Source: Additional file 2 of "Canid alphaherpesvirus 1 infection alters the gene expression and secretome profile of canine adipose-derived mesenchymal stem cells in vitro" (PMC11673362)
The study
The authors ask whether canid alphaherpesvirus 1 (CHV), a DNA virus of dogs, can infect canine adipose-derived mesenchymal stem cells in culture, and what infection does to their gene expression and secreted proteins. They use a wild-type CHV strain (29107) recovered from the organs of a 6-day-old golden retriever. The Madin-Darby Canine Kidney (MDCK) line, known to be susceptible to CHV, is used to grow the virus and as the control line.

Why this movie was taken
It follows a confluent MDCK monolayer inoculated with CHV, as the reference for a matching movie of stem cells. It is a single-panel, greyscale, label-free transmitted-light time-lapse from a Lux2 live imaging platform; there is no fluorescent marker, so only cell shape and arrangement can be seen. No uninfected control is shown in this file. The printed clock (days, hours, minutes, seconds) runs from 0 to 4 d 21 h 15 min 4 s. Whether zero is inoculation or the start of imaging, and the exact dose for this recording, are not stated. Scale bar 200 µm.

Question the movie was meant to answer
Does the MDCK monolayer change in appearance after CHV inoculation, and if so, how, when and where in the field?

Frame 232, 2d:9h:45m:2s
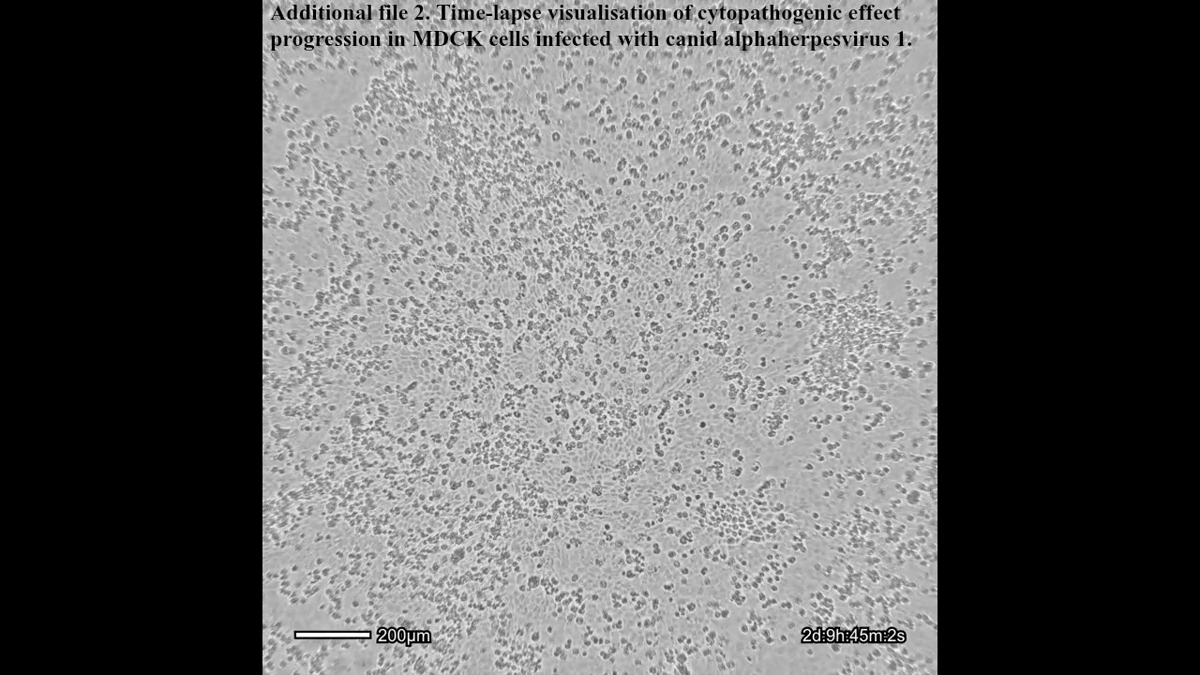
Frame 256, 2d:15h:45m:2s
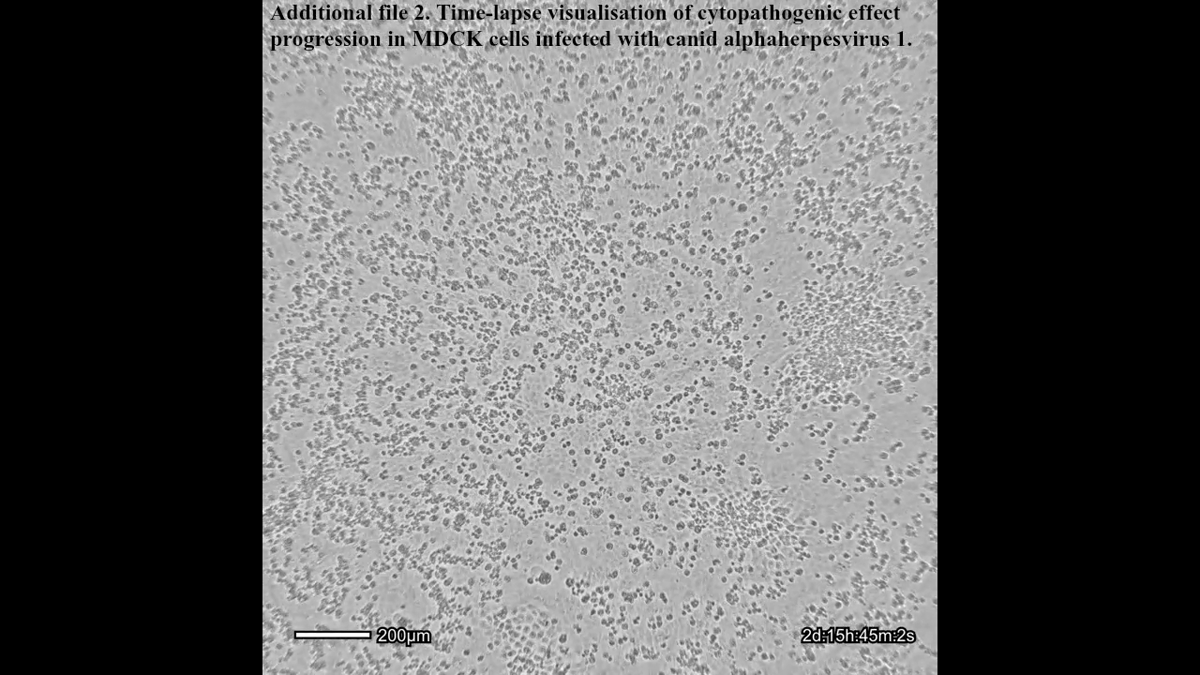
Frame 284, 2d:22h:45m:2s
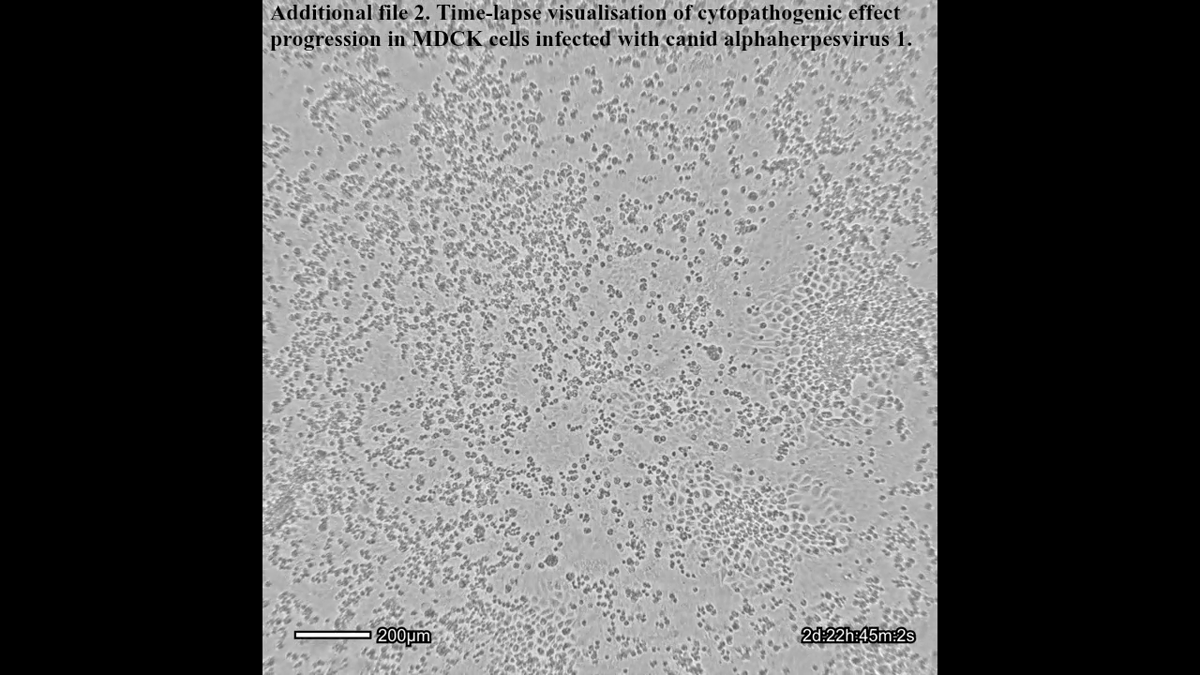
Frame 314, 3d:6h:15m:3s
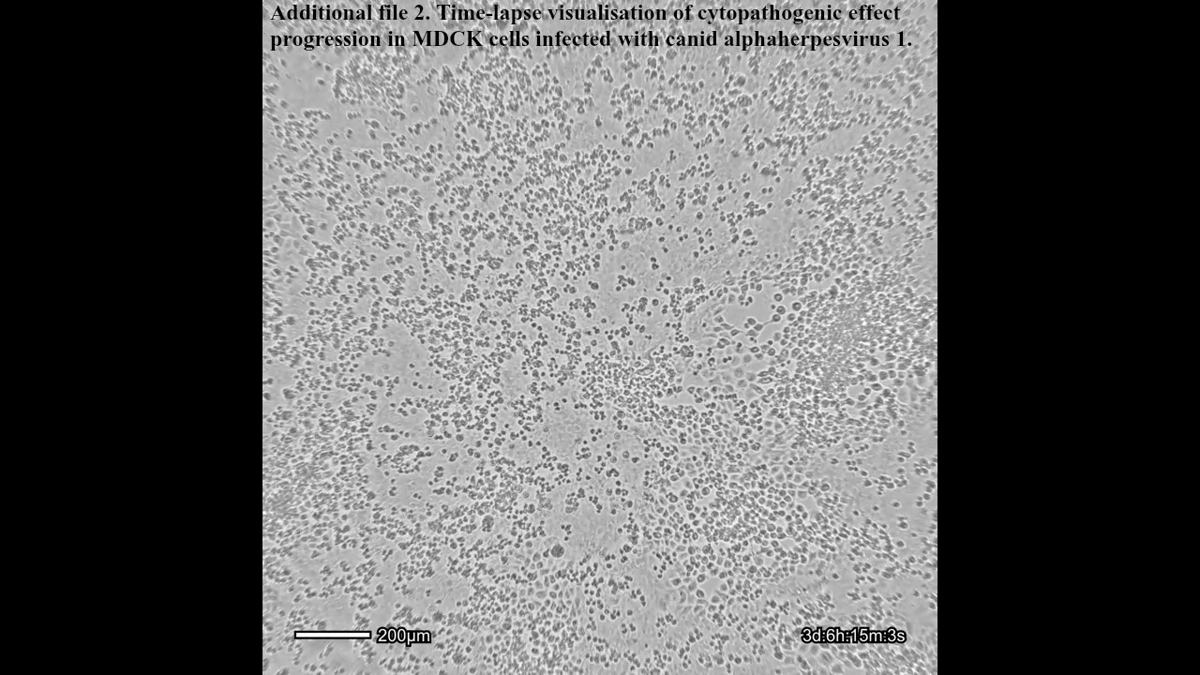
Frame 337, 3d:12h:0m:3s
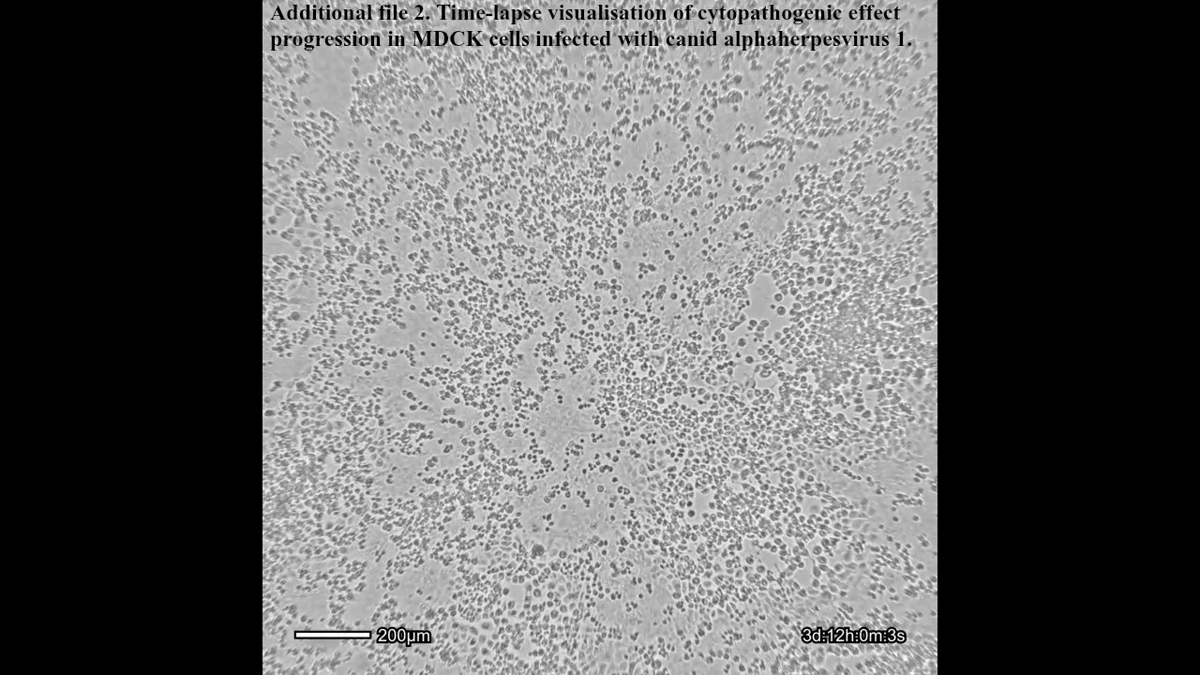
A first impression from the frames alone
The front of plump, rounding cells seems to advance faster than one replication cycle per cell. Seen: the side cluster grows from roughly 330 to 450 µm in 7 h (notes), and bright-edged plump cells appear in place at its margin. This gives an edge speed of roughly 9 µm/h if growth is two-sided, or up to about 17 µm/h if one-sided, so about one plump cell (20-30 µm) every 1-3 h. Established: an alphaherpesvirus cycle takes many hours. Inference: cells at the margin were probably infected well before they changed shape, or virus reaches cells several rows ahead, or the plump look is a mechanical response to loss of neighbour tension. The visible front would then be a delayed or mechanical signal, not the infection front.

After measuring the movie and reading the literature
Rim stretching inflates apparent spread around two foci
In one movie, two patches of virus-affected dog kidney cells widened at about 8-10 µm per hour over 7 hours, and roughly two fifths of that widening was tissue being stretched outward rather than new cells changing shape, although the share varied from almost none to over half at other times.

Some tests this claim needs cannot be run: there is no infection reporter, no force measurement, no uninfected control and no CHV growth curve (none found). What follows is about shape and movement only, in two foci of one field.

Between 2 d 15 h 45 min and 2 d 22 h 45 min both patches of plump, bright-edged cells grew: the side patch from about 352 to 460 µm across, the lower from about 222 to 368 µm, radial speeds of 7.7 and 10.4 µm/h. The first reader's size estimate holds.

Still frames hide that the tissue moves. Space-time slices show patch cores nearly still while the sheet around them swings back and forth with its debris. Followed backward, a rim strip about 52 px wide at frame 284 was about 25 px at frame 256. Around the foci area stretch was about 1.3-fold near the margin and absent beyond 60 µm, though the lower core dilated too, 1.17-1.20.

In material coordinates recruitment over these 7 h was 4.8 (side) and 6.6 µm/h (lower): about 37% of apparent growth was stretch, in 18 of 22 sectors recruitment was below apparent growth, and the result did not depend on flow radius. A synthetic stretch was recovered (1.48 for 1.44) and an unstretched image gave 1.00; 55 tracked debris particles agreed with the flow to a median 4.5 µm over 54 µm.

The share is not constant. In eight shorter windows stretch was a third or more in four, about 15% in one and near zero in three. In the lower patch at 270-284, recruitment was 10.3 µm/h.

With cells of roughly 33-40 µm, the 7 h mean is one row per 5-8 h, not 1-3 h; the fastest window is one per 3-4 h. Against a general-knowledge 6-9 h to first progeny, the mean does not require a front that outruns replication, but the fastest window leaves that open. Conversion was broadly sequential with distance in both foci.

So the reader's mechanical idea is partly right: motion inflates edge speed. Stretch alone is unlikely to cause plumping, because recruitment continued at 284-300 almost without it. A delay between infection and visible change remains likely and unmeasured.

The paper describes rounding, clustering and blank spaces, with stills in Fig. 2A. Sequential visible waves are known from HSV-1 plaques, and the speed argument from vaccinia. What is left is a modest correction to label-free plaque speed.

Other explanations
1. Delayed front: cells several rows ahead were already infected and the edge shows only rounding. Not excluded, about 0.45, compatible with the best explanation. For: the paper reports rounding from about 30 h, and scattered rounding occurs across the field before these fronts. Against: nothing direct; no marker.
2. Plumping purely mechanical, without infection: about 0.1. For: bright borders appear as the left and lower-right rims stretch. Against: recruitment continued at 284-300 with almost no stretch in 2 of 2 foci. Untested directly.
3. Inward movement of already plump cells (the reader's refuter): about 0.05 for 256-284, when net rim motion was outward. For: inward sheet flow met the lower front after frame 289.
4. True faster-than-cycle spread, as argued for vaccinia: about 0.1-0.15. For: lower focus 270-284. No direct test.
5. Artefact: below 0.05. Result stable over flow radius 6-14, classifier thresholds 0.4-0.6, and a synthetic control.

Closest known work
NEAREST OPENED: PMC8310316, live plaque imaging including HSV-1: a wave of chromatin condensation spreads to neighbours, followed after a delay by membrane permeabilization. Same: sequential visible waves in a herpesvirus plaque. Differs: Vero cells and dyes; no tissue-flow correction in the passages read.
PMC3187608 (opened), commentary on Doceul 2010: vaccinia plaques grow faster than replication allows, by virus repulsion. Same argument as the first reader's; different virus, with a reporter.
PMC9230387 (opened): CHV-1 in polarized MDCK, protrusions in non-polarized MDCK; no front kinetics in the passages read.
PMC3709573 (abstract only): vaccinia spreads fourfold faster than predicted.
PMC9257086 (abstract only): uninfected neighbours squeeze bacterially infected epithelial cells; here the rim is drawn outward.
LEFT AS NEW: splitting label-free CHV focus growth in MDCK into stretch and recruitment, for two foci.

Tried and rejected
One-dimensional brightness fronts jumped between thresholds; used only for direction of motion, and their contrary large values after frame 284 are reported above. Regional phase-correlation drift mixes sheet flow with stage drift. Two debris checks failed (a check crashed, a check found no peaks), replaced by a check. A check failed on a library argument and was rerun as a check. Core cell sizes from a check look merged and are unused. Single-sector values over short windows are noisy, some negative. Searches for a CHV growth curve, herpesvirus monolayer mechanics and herpes time per cell gave nothing closer. I withdraw my earlier wording that stretch is confined to the rim and that a row always takes 5-8 h.

